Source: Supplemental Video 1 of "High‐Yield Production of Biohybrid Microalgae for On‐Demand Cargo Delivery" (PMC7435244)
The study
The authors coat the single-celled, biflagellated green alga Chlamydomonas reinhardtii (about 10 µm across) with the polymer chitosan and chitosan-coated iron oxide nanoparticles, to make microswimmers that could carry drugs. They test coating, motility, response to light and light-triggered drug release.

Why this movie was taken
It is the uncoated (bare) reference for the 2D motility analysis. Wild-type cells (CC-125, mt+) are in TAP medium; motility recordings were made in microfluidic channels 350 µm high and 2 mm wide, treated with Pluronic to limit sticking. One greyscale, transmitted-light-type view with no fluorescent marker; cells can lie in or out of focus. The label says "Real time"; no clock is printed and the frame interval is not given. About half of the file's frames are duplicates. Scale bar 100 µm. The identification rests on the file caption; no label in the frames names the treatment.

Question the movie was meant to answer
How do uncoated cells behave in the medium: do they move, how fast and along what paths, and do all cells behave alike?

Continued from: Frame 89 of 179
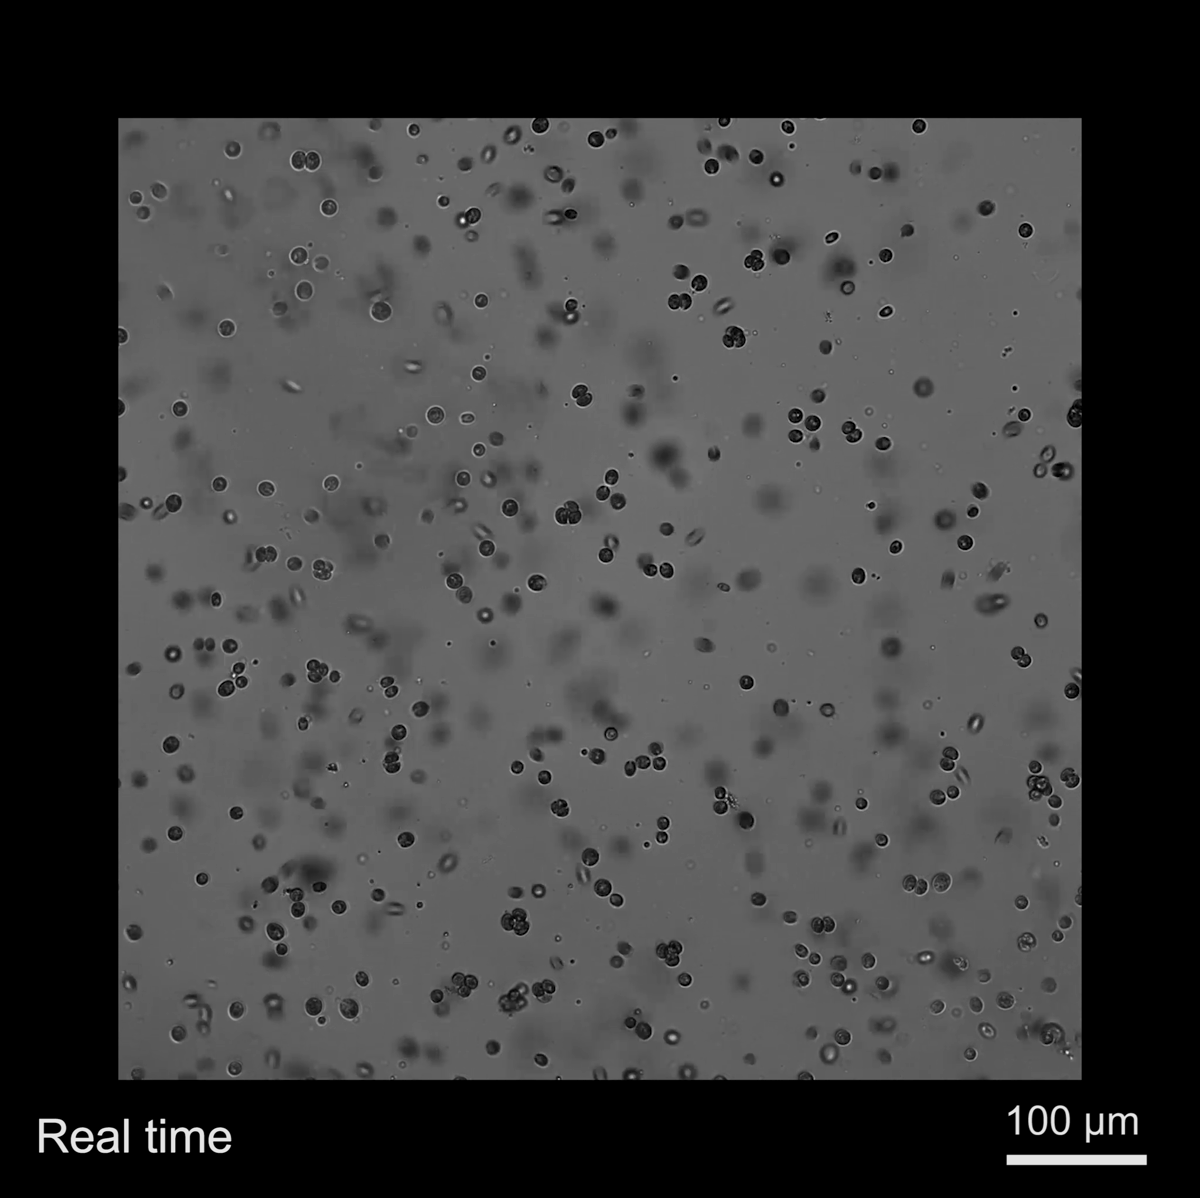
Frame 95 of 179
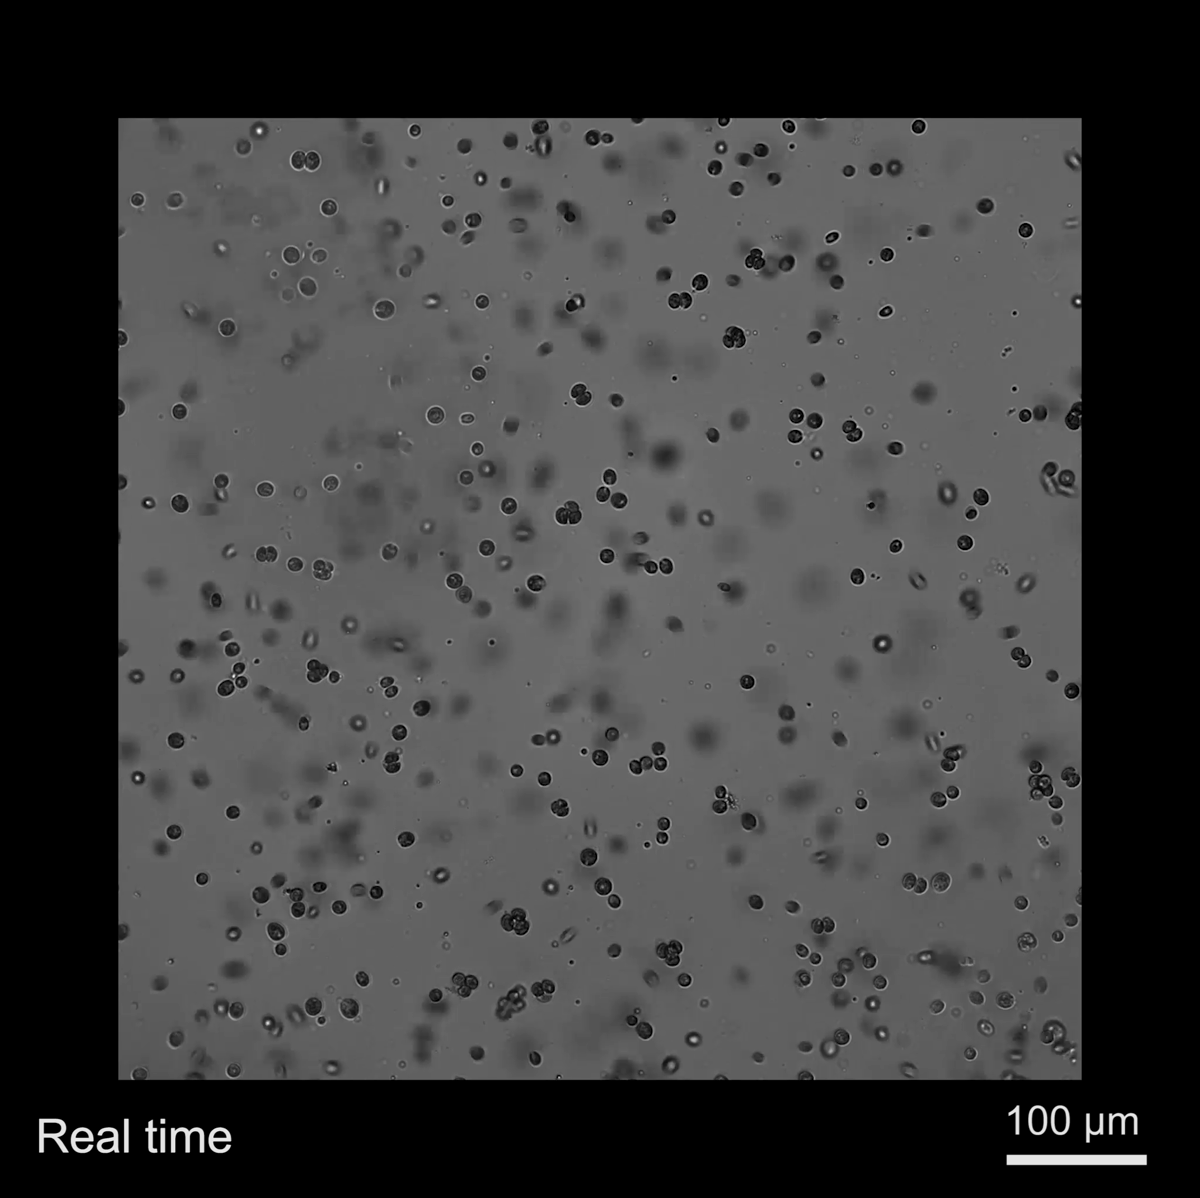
The swimmers continue to use the full depth of the channel, so their paths in this view are projections of three-dimensional tracks. Near the middle, one oval cell travels about 27 µm almost straight, in steady steps. A neighbour covers only about 15 µm, its steps shortening as its outline becomes round and ringed, as expected if it tilts toward the viewing axis; slower beating remains possible. Three other cells shift just 5 to 7 µm while their optical appearance changes strongly: two gain bright centres and one loses its own to become a dark blur. They are probably rising or sinking through focus, which a two-dimensional speed measurement would undercount.

Another oval cell glides about 28 µm away from a sharp, settled cell it had been almost touching, with its long axis turning toward its heading. The settled cell stays put, as do most nearby compact groups, giving no sign of capture on contact or of a non-travelling cell starting to swim.

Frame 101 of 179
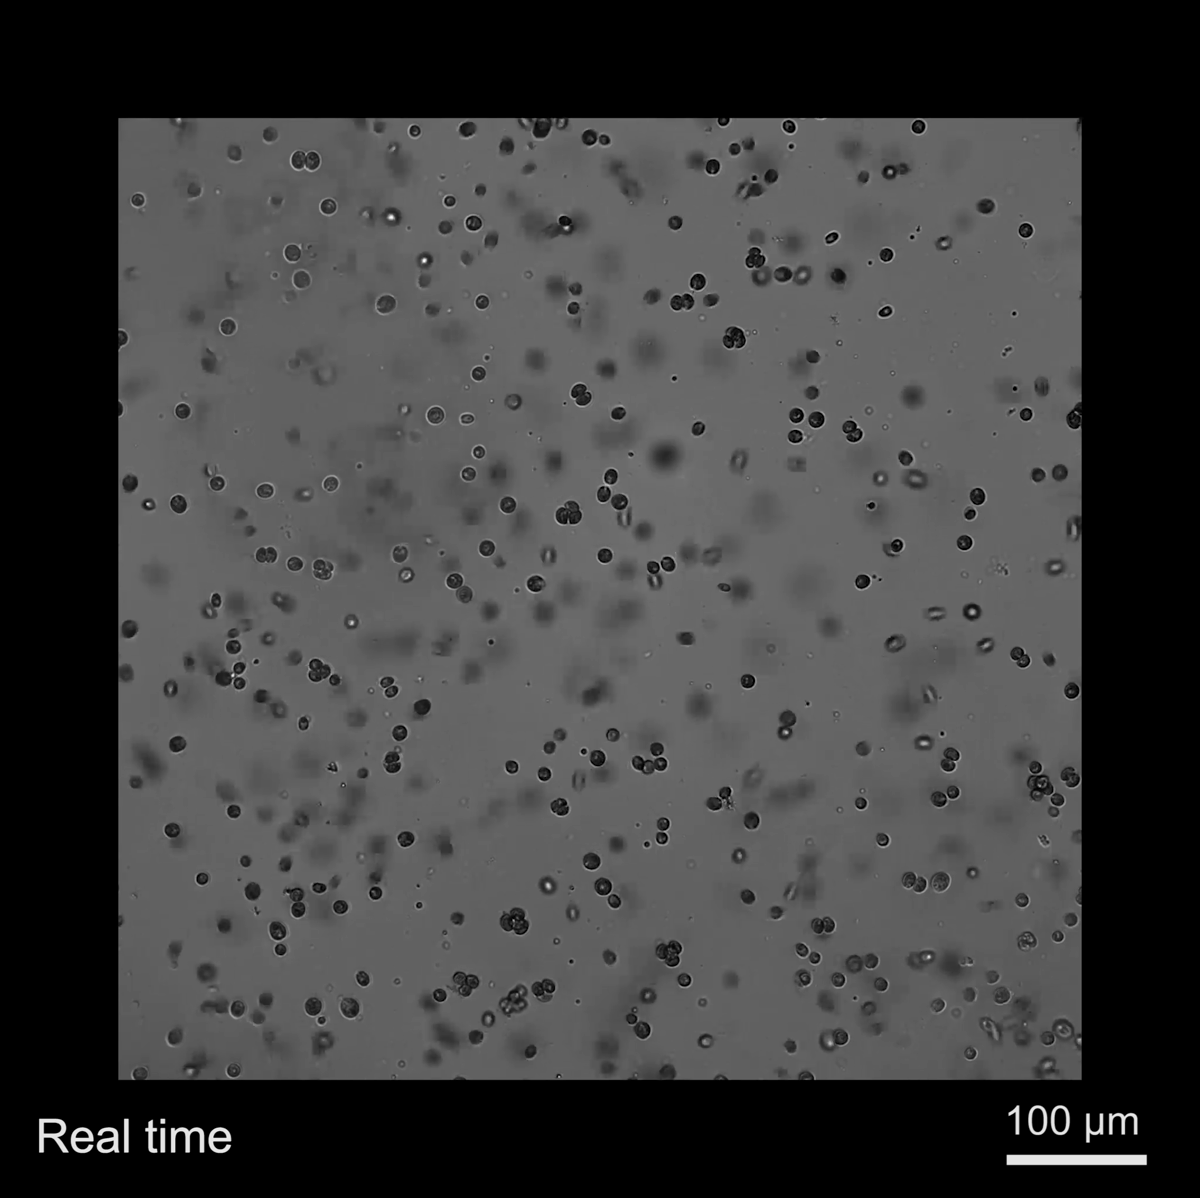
Individual swimmers still steer their own courses around an unmoved settled fraction. Near the centre, three cells head the same way, covering about 27 to 29 µm in steady steps, while another among them swims about 19 µm in nearly the opposite direction. This argues against a uniform current; the shared heading may be chance, and this view alone cannot establish a light response.

One dark, blurred swimmer crosses a settled pair and emerges beyond it as a bright-centred oval, about 19 µm from its start. The pair barely shifts, so the swimmer probably changed depth as it passed over or under, with no sign of sticking.

A round, bright-centred cell to the right adds support for swimming along the viewing axis. It holds position for most of the interval, then becomes oval and moves about 10 µm. It was probably pointing along that axis and then tilted into the viewed plane, although a pause in flagellar beating followed by a restart would look similar.

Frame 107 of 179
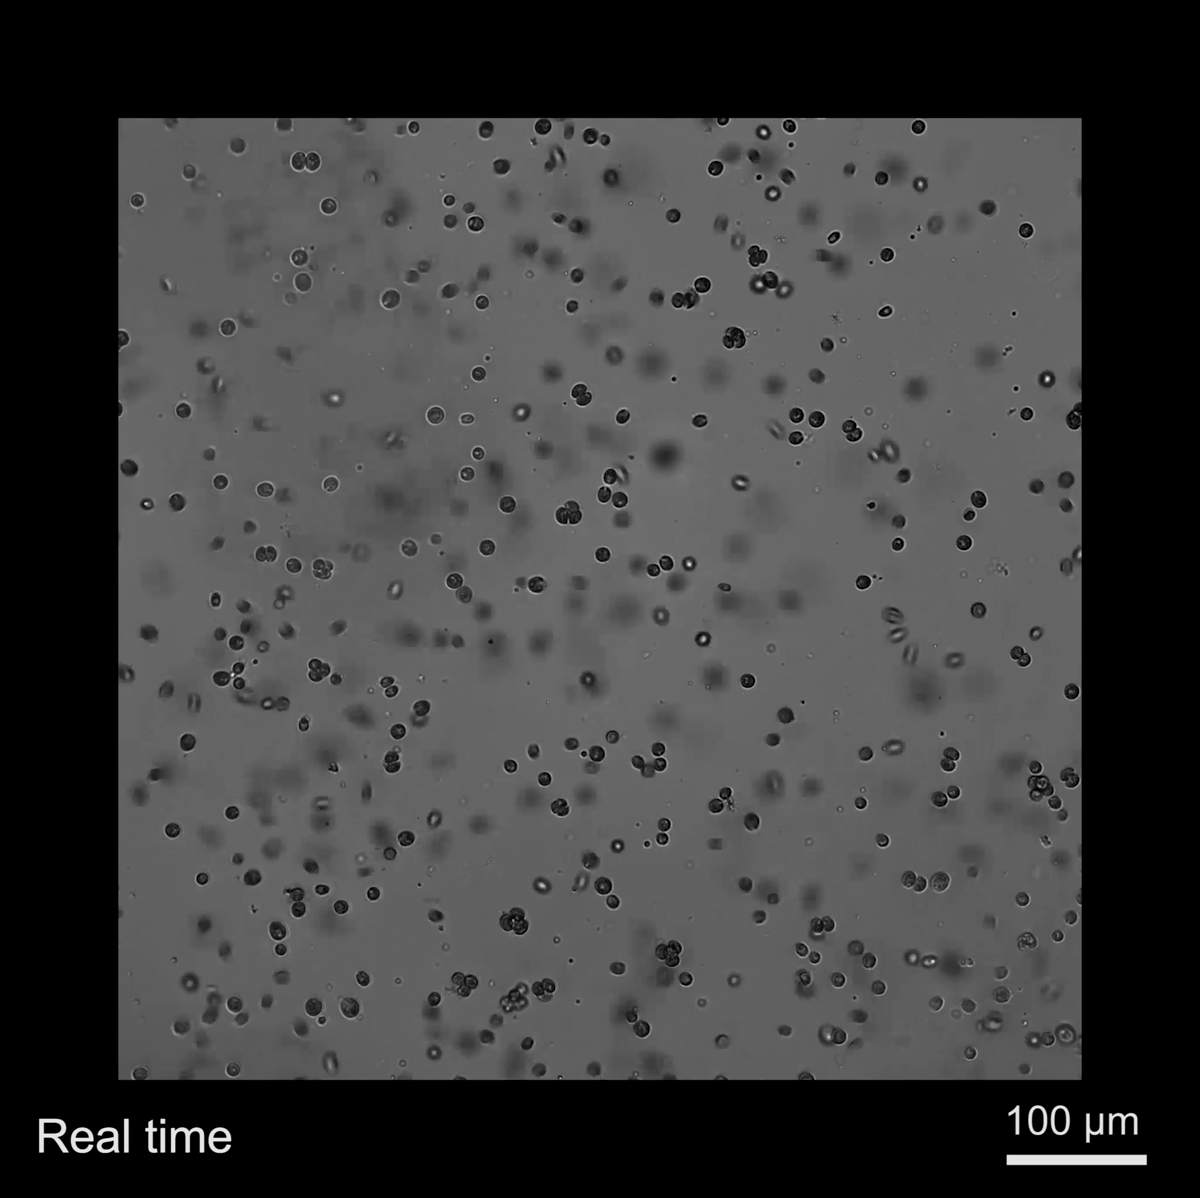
The swimmers reorient in three dimensions while they move. One cell near the centre goes from oval to round and back to oval with its long axis along a new line. Its steps shorten while it is round and lengthen again afterwards, covering about 16 µm in all. It probably swung through the viewing axis as its flagella pulled unequally or as its body rolled along a helix; a brief slowing is possible, but would not by itself explain the shape changes. Two neighbours, covering about 12 and 16 µm, show the first half of this sequence, becoming round and bright-centred as their steps shorten.

To the right, two ovals converge, merge in outline and reappear as two separate cells. Their identities are lost in the overlap, but they do not stay attached, whether they touched or passed at different depths. A third oval nearby swims about 32 µm. Most sharp pairs and compact groups still hold position, so the non-travelling fraction persists.

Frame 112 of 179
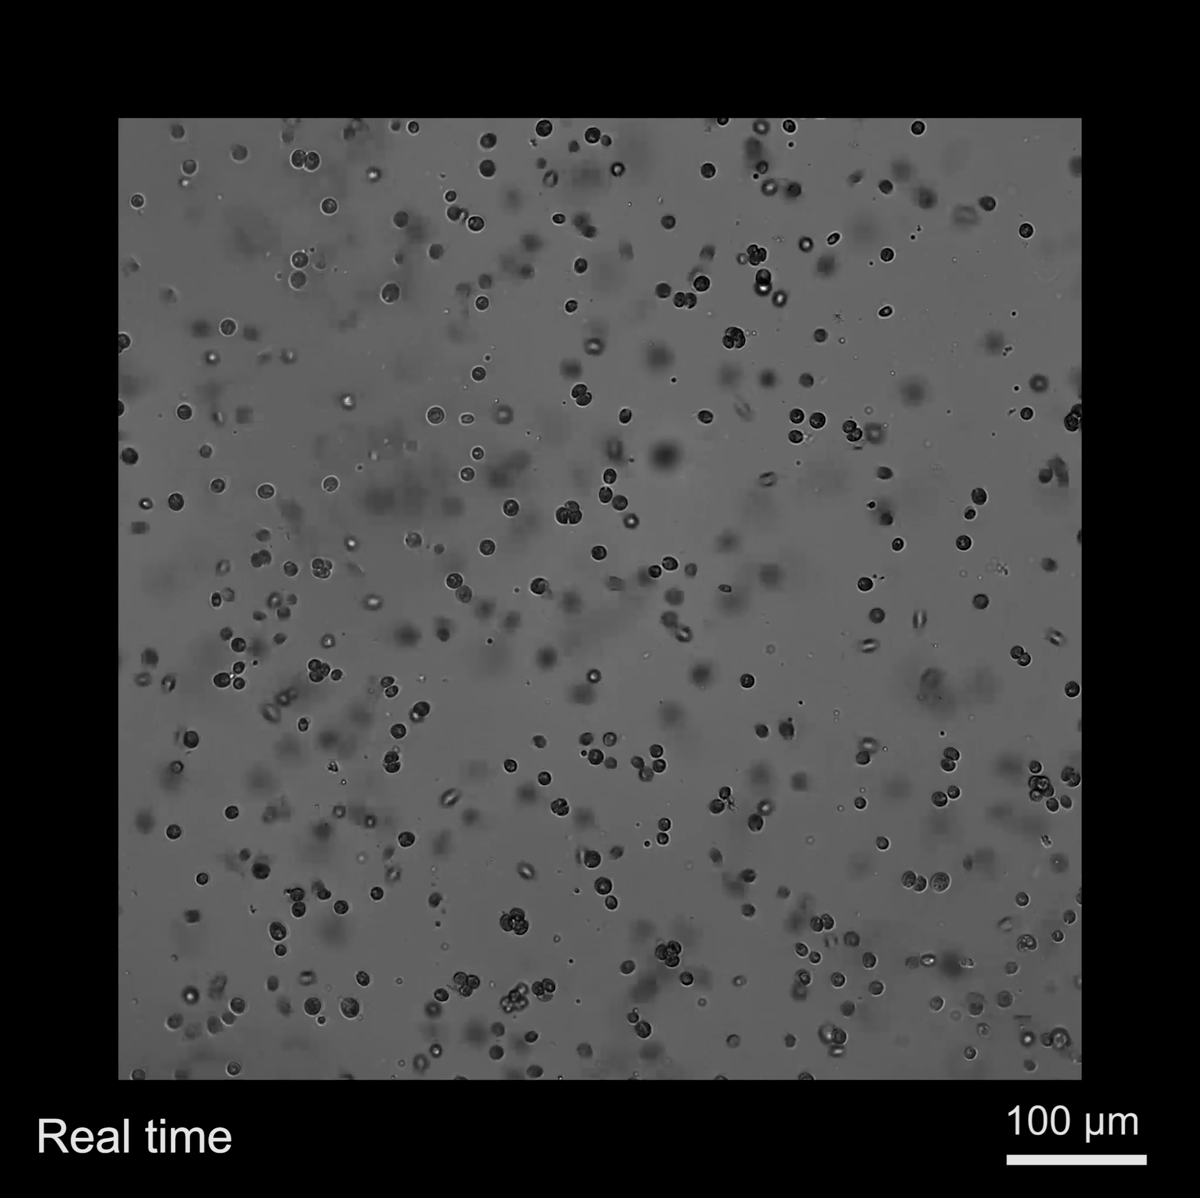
The swimmers disperse along independent headings, even from close neighbours. To the right, three ovals lying in a row separate. Two cover about 25 µm each in clearly different directions, while the third advances only about 11 µm and becomes round and dark, probably by tilting out of the plane. No shared current would separate them this way, so each probably follows its own flagellar drive.

Near the centre, two cells show little sideways displacement while changing optically in opposite ways: one loses its bright centre, while a blurred one beneath a settled trio gains one. The trio stays sharp, so the cells are probably moving in depth rather than the microscope drifting in focus. Another cell goes from round to oval as it moves about 14 µm, as expected of tilting into view.

One oval crosses a cell of that trio and leaves it in place, again without capture. Most compact groups remain still.

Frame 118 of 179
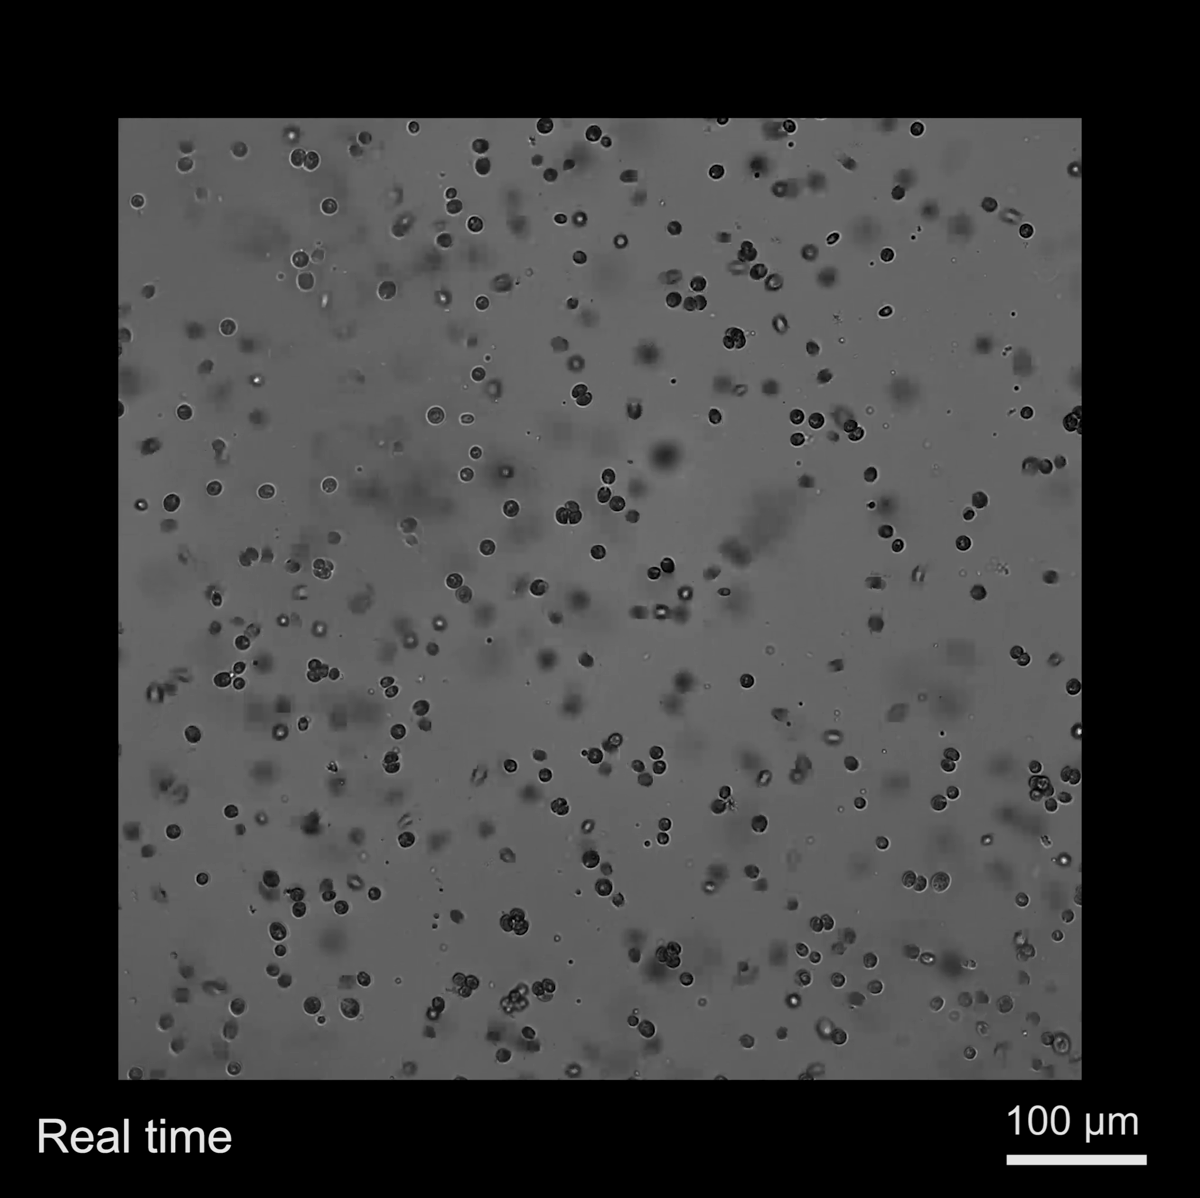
The population keeps its mix of steady swimmers and slow or settled cells, and the slow fraction is not entirely inert. To the right of centre, two ovals swim about 27 µm each along nearly straight paths, one moving away from the other. A third covers about 13 µm, its steps shortening as it becomes round and bright-centred, consistent with tilting out of the plane.

In the upper part of the view, an apparent group loosens: a ringed oval advances about 17 µm in fairly even steps while its bright-centred neighbour moves the other way. These two were not daughters held in one wall. The compact cluster beside them creeps about 7 µm as a unit, so a member may have exposed, beating flagella, or passing swimmers may drag it. Close by, a slow, nearly sharp cell travels about 11 µm up against a settled pair, and the pair shifts about 8 µm as it arrives. The newcomer probably pushes the pair directly or through the fluid, so neighbours can move cells that do not swim themselves.

Several sharp singles also creep about 6 µm, in differing directions, making a shared current unlikely. One does so with no swimmer touching it, so weak beating remains plausible for some.

